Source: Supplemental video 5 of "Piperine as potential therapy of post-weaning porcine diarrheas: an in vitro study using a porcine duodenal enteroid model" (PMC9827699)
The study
The authors grow enteroids ("mini-guts") from duodenal crypts of weaned piglets and test what piperine, an alkaloid from black pepper, does to processes linked to post-weaning diarrhea, including fluid secretion.

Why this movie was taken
It is one condition of a swelling assay, in which the area of each 3D enteroid is measured as a readout of fluid secretion. Enteroids in Matrigel were given 20 µg/mL piperine for 1 h, then 5 µM forskolin (an adenylate cyclase activator) was added. Companion movies show vehicle, forskolin alone, and forskolin with other channel blockers. This is a single greyscale view of many enteroids at different depths, apparently transmitted light; no fluorescent marker is described. Images were taken every 5 min; the printed clock runs from 0:00:00 to 3:00:00 (h:min:s), with zero presumably close to forskolin addition, though this is not stated. Scale bar 1000 µm. The frames carry no treatment label; identification is from the file number and caption.

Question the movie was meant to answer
Does the size or shape of enteroids change over 3 h with forskolin after piperine pretreatment, and if so, how and when?

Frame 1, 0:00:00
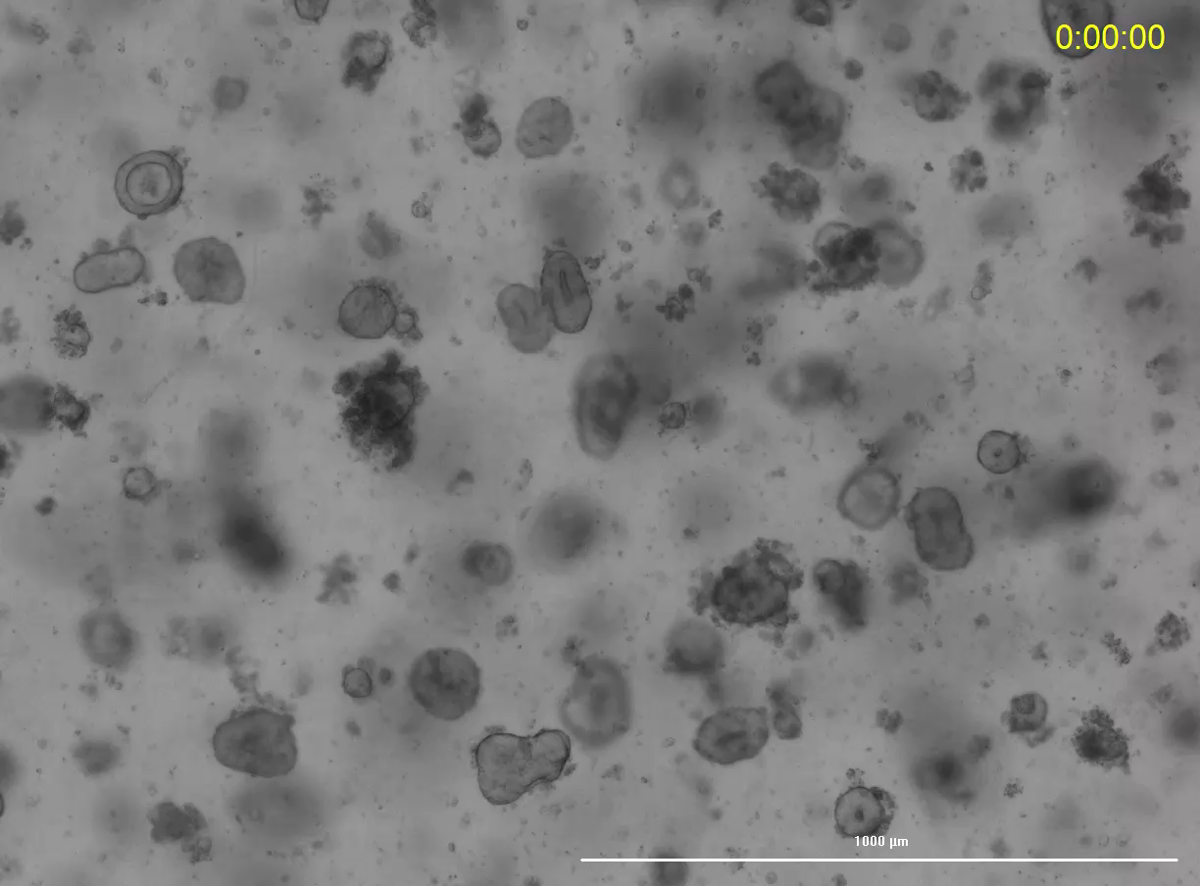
Each closed body here is an enteroid, a single-layered duodenal epithelium grown from crypt cells in Matrigel, normally with its apical surface facing a sealed lumen. Fluid secreted inward cannot drain away, so secretion should inflate the enteroid. Forskolin raises cAMP, and protein kinase A then opens apical CFTR chloride channels. Basolateral NKCC1 loads the cells with chloride, and basolateral K+ channels maintain the electrical drive; sodium and water follow chloride into the lumen. Enterotoxins use the same cAMP pathway in secretory diarrhea. The experiment asks whether an hour of piperine blunts it; work in human T84 cells points to block of cAMP-activated K+ channels, but swelling alone cannot identify the target.

The enteroids now look largely uninflated. Many of the sharper ones are compact spheres or ovals, roughly 70–150 µm across, some with a slit-like or indistinct lumen. A few already hold an open lumen, one containing a dense core that is probably shed cells, and one is bilobed, suggesting early budding or fusion. Ragged dark clumps are probably dead or dissociated cells that may not respond. Enteroids at other depths are blurred, so the sharp-edged ones are the best gauges. With no earlier frame, any effect of piperine itself cannot be judged.

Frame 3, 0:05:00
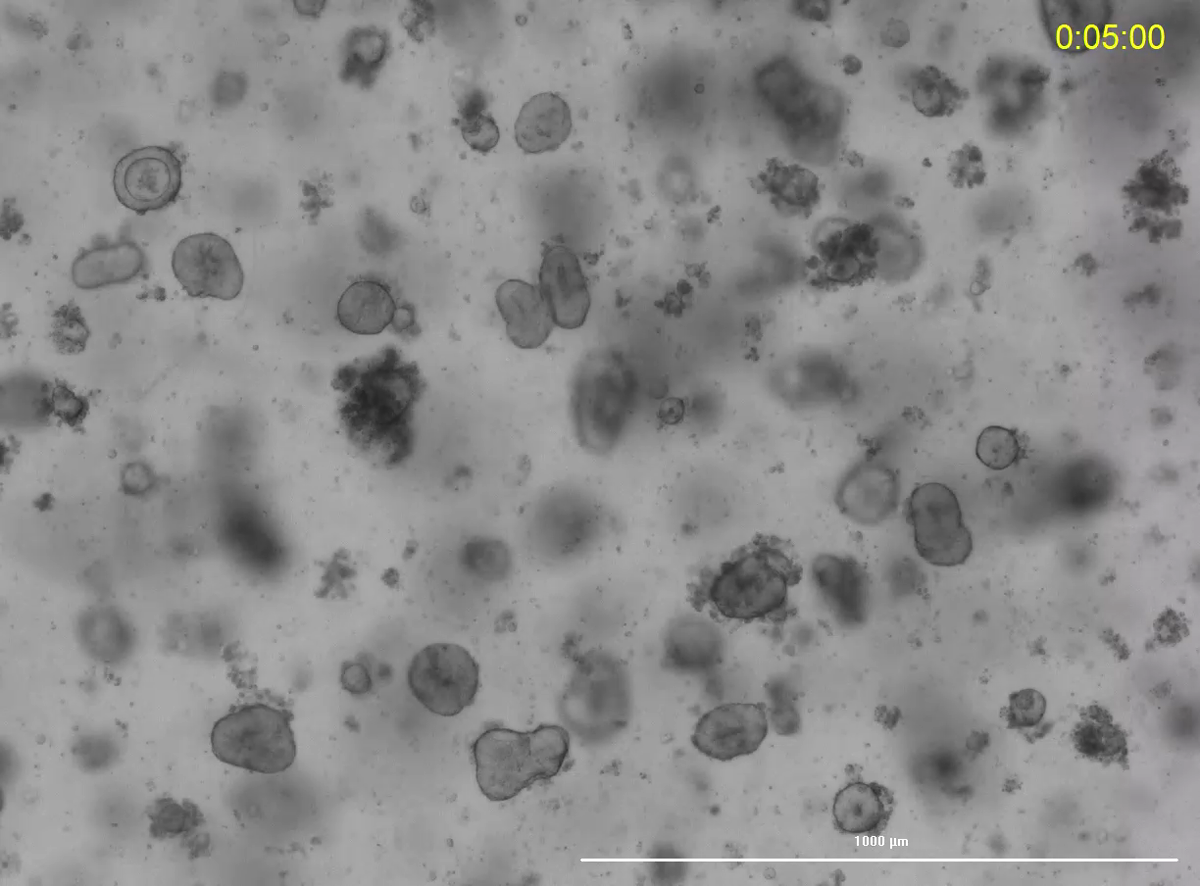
The enteroids have not measurably swollen in the first five minutes, so any fluid secreted so far is too little to stretch the epithelium. The sharper ones keep their size and outline: the enteroid with the dense luminal core still has the same thick wall and open lumen, the bilobed one keeps its waist, and the touching pair remains compact. A slight shift in focus and brightness crispens some margins and blurs some lumens, so those differences should not be read as remodelling.

This flat start does not yet show a piperine effect. Forskolin must first diffuse through the Matrigel and raise cAMP, and water must then accumulate before volume changes. In other intestinal organoids, cAMP can rise within minutes, while clear swelling commonly takes tens of minutes. An ordinary lag and blunted secretion would therefore look alike here.

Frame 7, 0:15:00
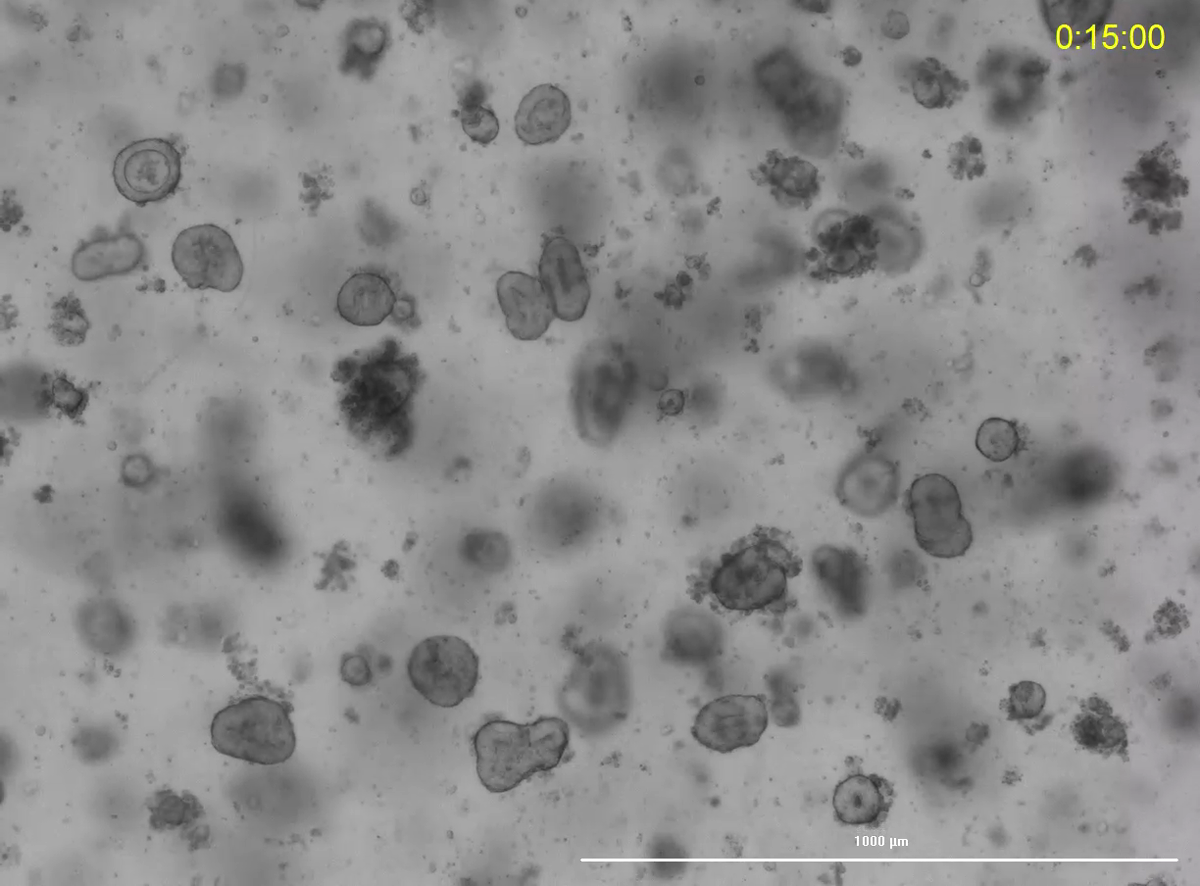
The enteroids have not enlarged by fifteen minutes, but their lumens are probably beginning to open. Outlined area is unchanged in the sharp enteroids since 0:05, within about 0.5% on average. Inside them, however, the small oval near the top now shows a faint ring of epithelium around a paler centre. The saddle-shaped enteroid low in the field gains the first trace of a luminal border, and a pale gap appears in the rounder member of the touching pair. The enteroid with shed cells inside, already open, keeps its width, and the whole field drifts together.

Overall sharpness did not improve over these ten minutes, so better focus is an unlikely cause, though the new borders are faint. The order makes sense: a slit can part around a few picolitres before the outline moves, because in an enteroid about 120 µm across a 5% rise in volume widens it by only about 2 µm. Slow onset and piperine-blunted secretion both remain possible.

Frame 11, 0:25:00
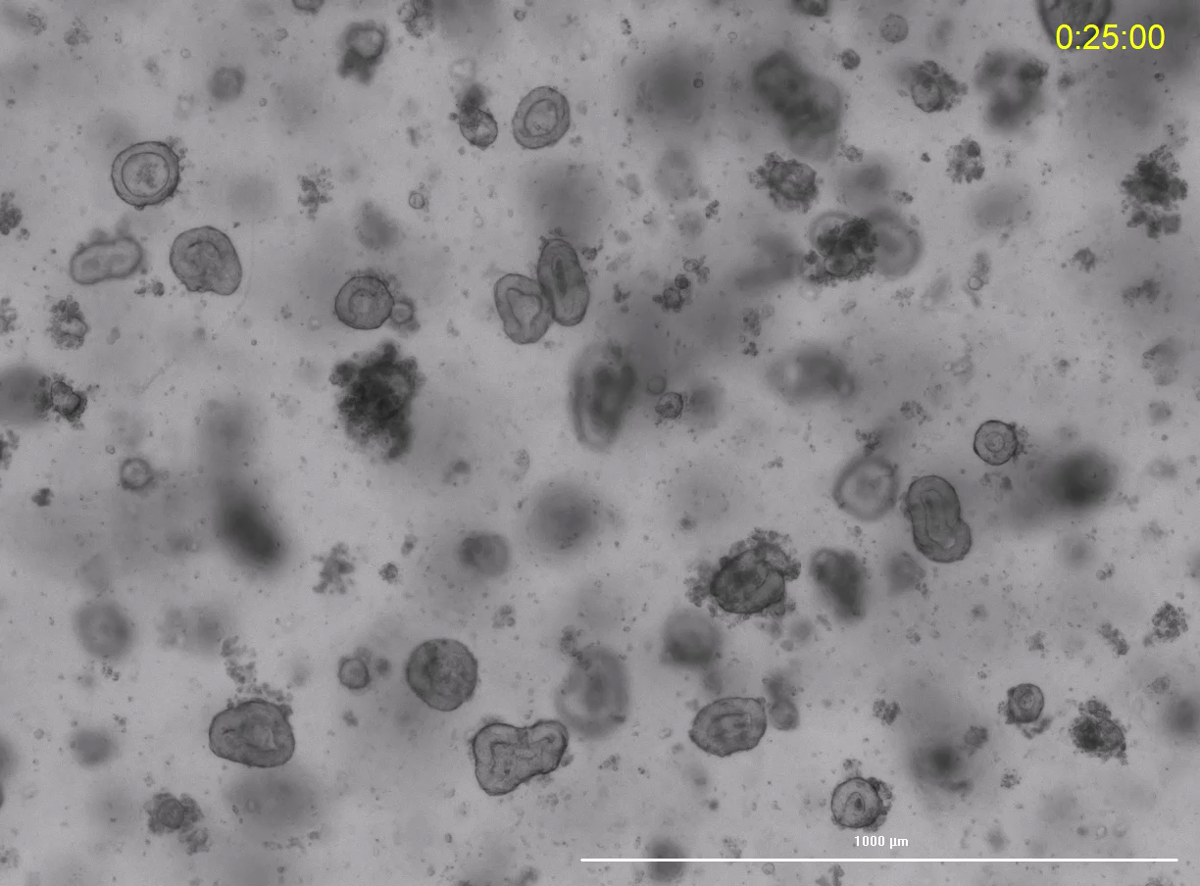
The enteroids are probably now accumulating their first luminal fluid: previously slit-like or indistinct lumens have become defined spaces in several of them. In the touching pair, the rounder enteroid gains a clear, roughly triangular lumen, faint at 20 min and plainer at 25. The small oval near the top edge now shows a ring of epithelium around an open centre, and a lumen is visible through both lobes of the larger bilobed enteroid.

Outer outlines have grown by a few micrometres at most, which is compatible with real secretion. A 40 µm lumen occupies only about 4% of the volume of a 120 µm enteroid, so filling it would widen the whole by less than 2 µm. Area measurements could therefore miss this phase. CFTR-driven chloride and water entry is the likely cause, implying that piperine has not abolished secretion. However, focus and contrast also changed, so sustained swelling must confirm this.

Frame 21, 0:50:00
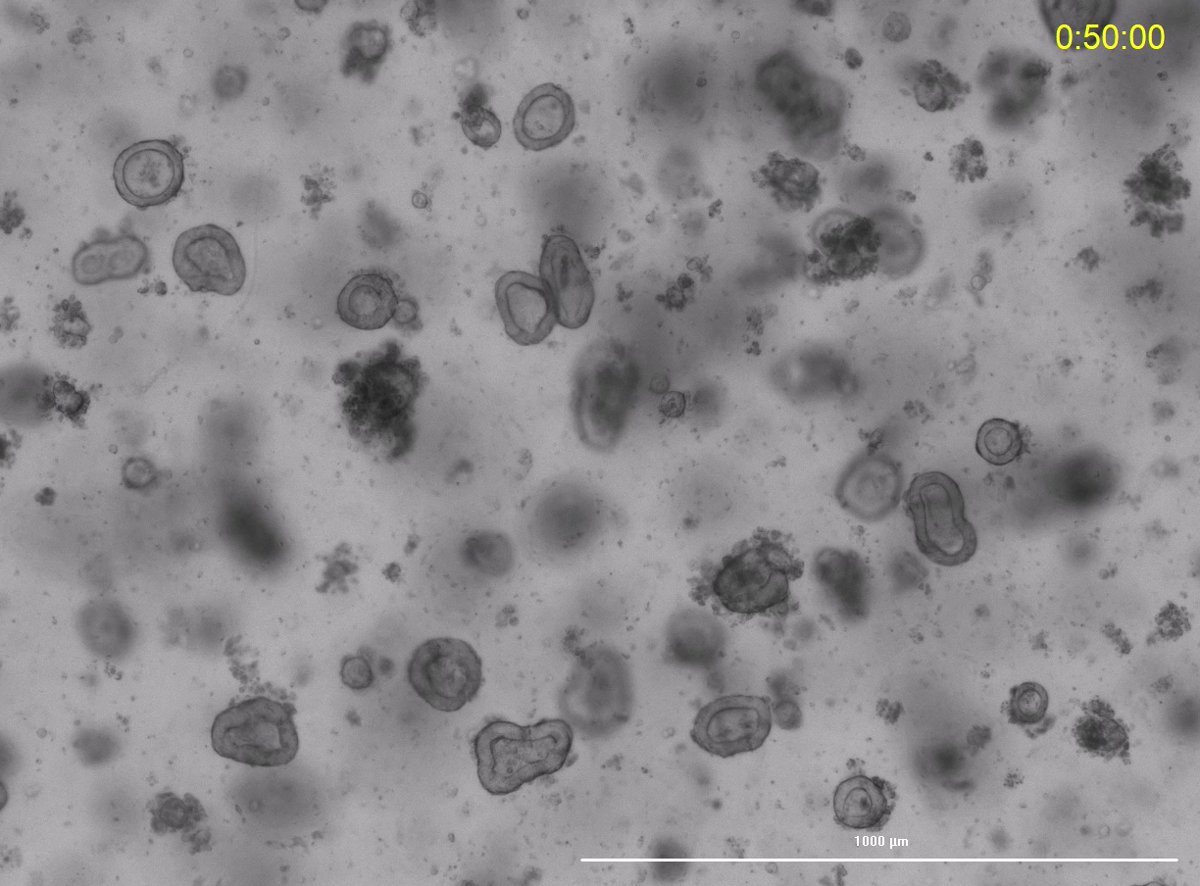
The enteroids are now secreting fluid into their lumens faster than they lose it, and the sustained filling supports the tentative reading at 25 min. The lumen gradually widens in the rounder member of the touching pair, the small oval near the top and the bilobed enteroid beside the blurred one, whose narrow central cleft becomes an open channel through both lobes. Outer outlines expand only slightly, roughly 4–12 µm in the clearest cases, while the ragged clumps barely change, so a focus shift is unlikely to explain it all.

The lumens open more visibly than the outlines grow because the thick epithelium takes up early filling by spreading and thinning around the fluid. Persistent waists suggest modest pressure, or walls and Matrigel that still resist rounding. The probable driver is CFTR-dependent chloride secretion. Piperine has therefore not stopped net fluid entry, though whether it slows it requires the forskolin-alone curve.

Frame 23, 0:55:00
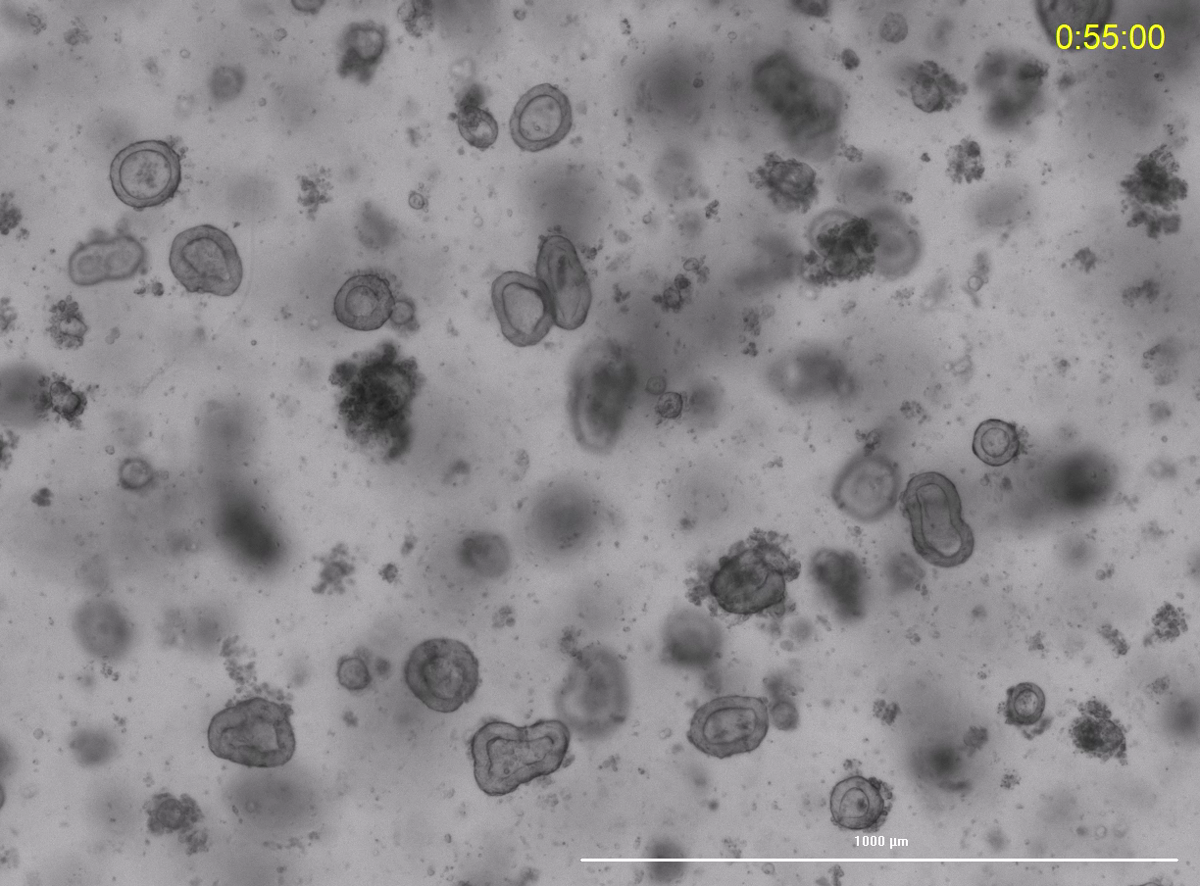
The enteroids are probably still filling, slowly. The clearest sign is in the bilobed enteroid beside the blurred one, where the channel joining its lobes is slightly wider and the flanking epithelium slightly thinner. The small round enteroid nearby may also have gained a few micrometres of lumen. Outer outlines barely change and the ragged clumps keep their form, while everything shifts together with field drift. Five minutes of change is close to the limit of detection, so I read this as continuing the earlier trend, not a new phase.

That pattern fits a roughly constant wall volume: widening a 42 µm lumen to 45 µm in a 74 µm enteroid would add only about 1 µm to its outer diameter. The cells probably flatten as chloride-driven water enters. No enteroid visibly collapses, so the epithelial seal appears to hold. Net secretion thus persists despite piperine, but without rapid ballooning by 55 min; that alone does not prove inhibition.

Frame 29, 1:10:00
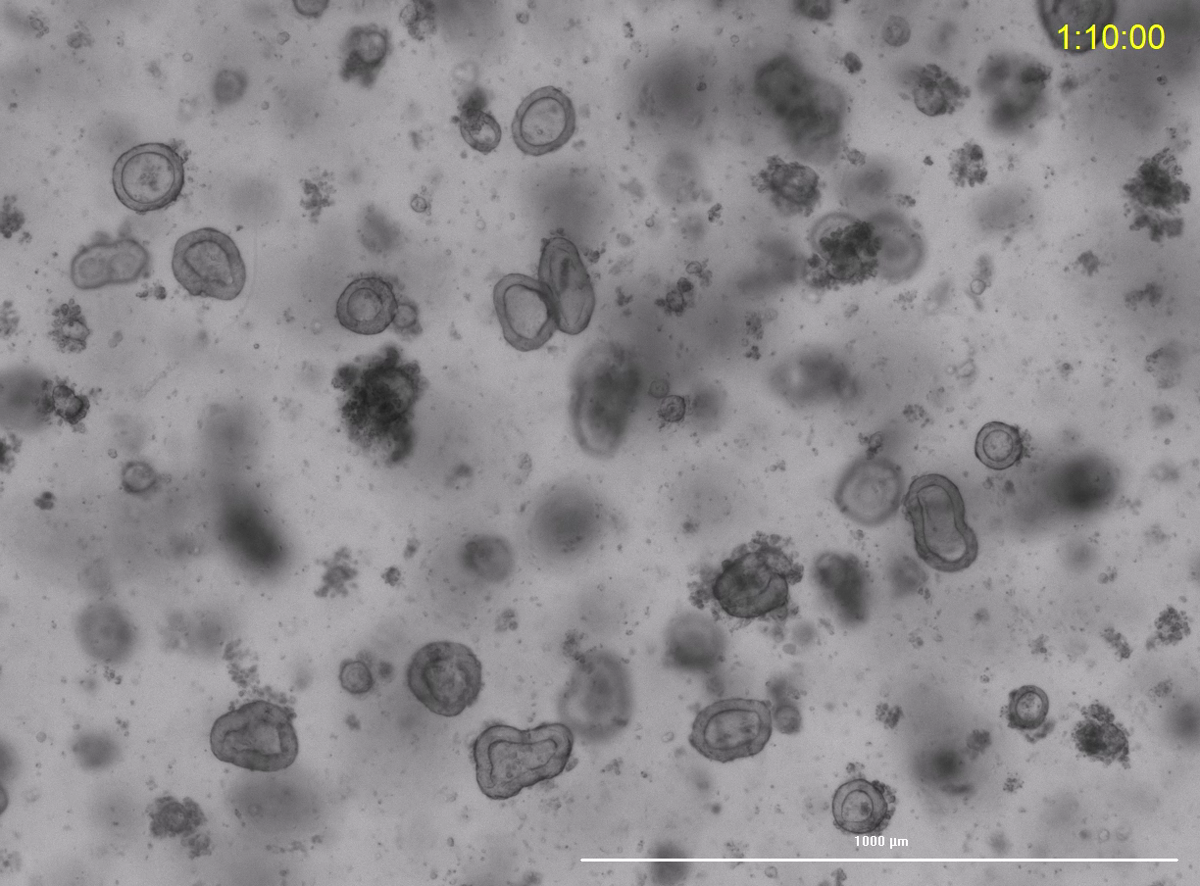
The enteroids continue to fill slowly, with no sudden ballooning by 70 min. The bilobed enteroid beside the blurred one shows this best: its joined lumen broadens, most clearly in the lower lobe, and its outline lengthens by about 6 µm, yet the waist remains. The small oval near the top and the rounder member of the touching pair also hold wider, clearer lumens. Outlined area in the sharp enteroids rises about 4% on average over these fifteen minutes.

The response is uneven: a round enteroid low in the field holds only a small, irregular lumen inside a thick wall and gains little more than 2%, perhaps because of leakiness or different cell composition.

Slow filling would fit partial block of K+ channels. As chloride leaves through CFTR, the cell depolarises; reduced K+ exit would weaken the drive for further chloride exit without closing CFTR. Thick, stiff walls or modest CFTR activity could look the same, so this remains a guess.

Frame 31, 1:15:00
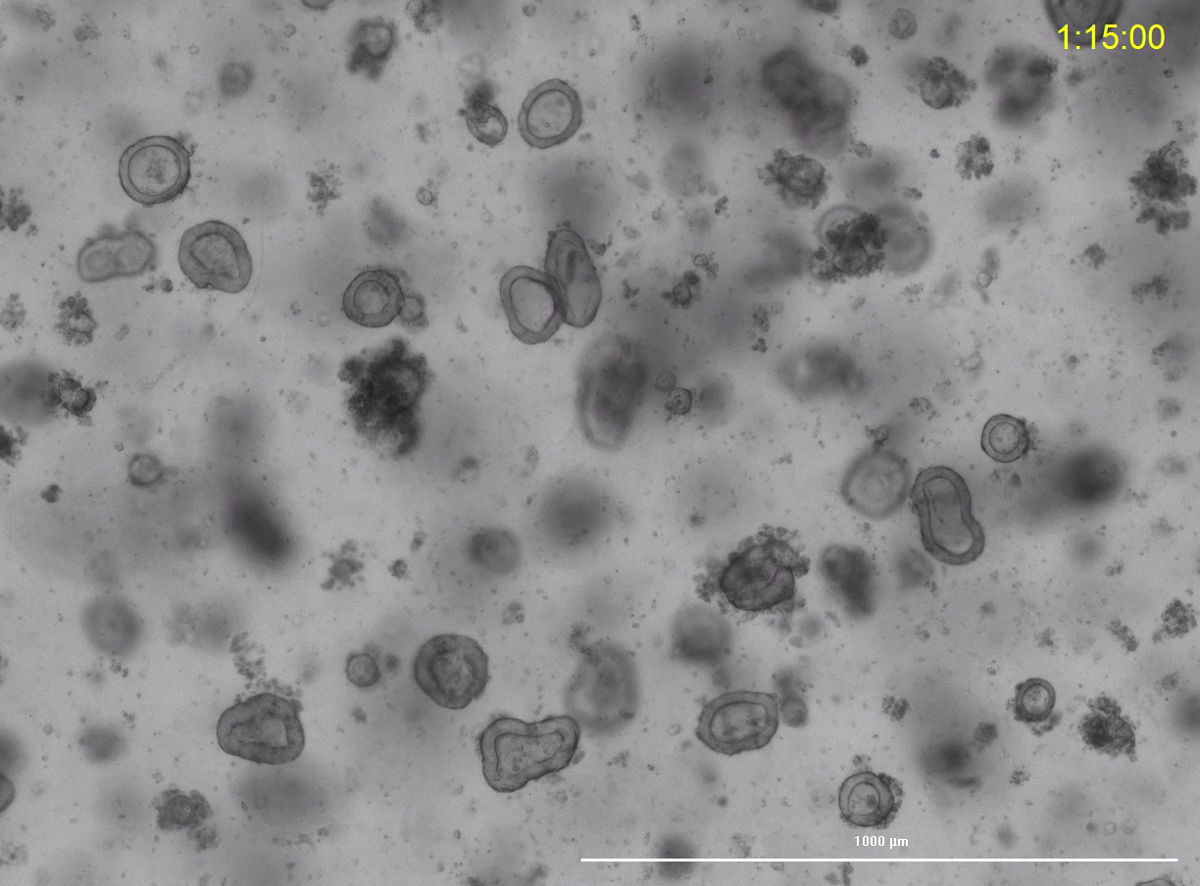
The enteroids are still filling, but too slowly for five minutes to show by eye. Outlined area rises by just under 1% on average in the sharp enteroids, every one of them slightly larger, so secretion still exceeds absorption and leak. The bilobed enteroid beside the blurred one keeps its waist around a marginally wider channel, and the touching pair and the small oval near the top keep their forms. Everything moves together with the ragged clumps, which is drift.

The round, poorly filled enteroid low in the field, about 125–130 µm across, keeps an irregular lumen inside a thick wall.

Shape adds a clue. The saddle-shaped enteroid beside it still has an inward-curving wall, with the lumen following the same bend. High luminal pressure should push such a wall outward, so pressure is probably still modest relative to the stiffness of epithelium and Matrigel. Weak secretion under piperine would fit, but so would a compliant epithelium still filling; the forskolin-alone movie must decide.

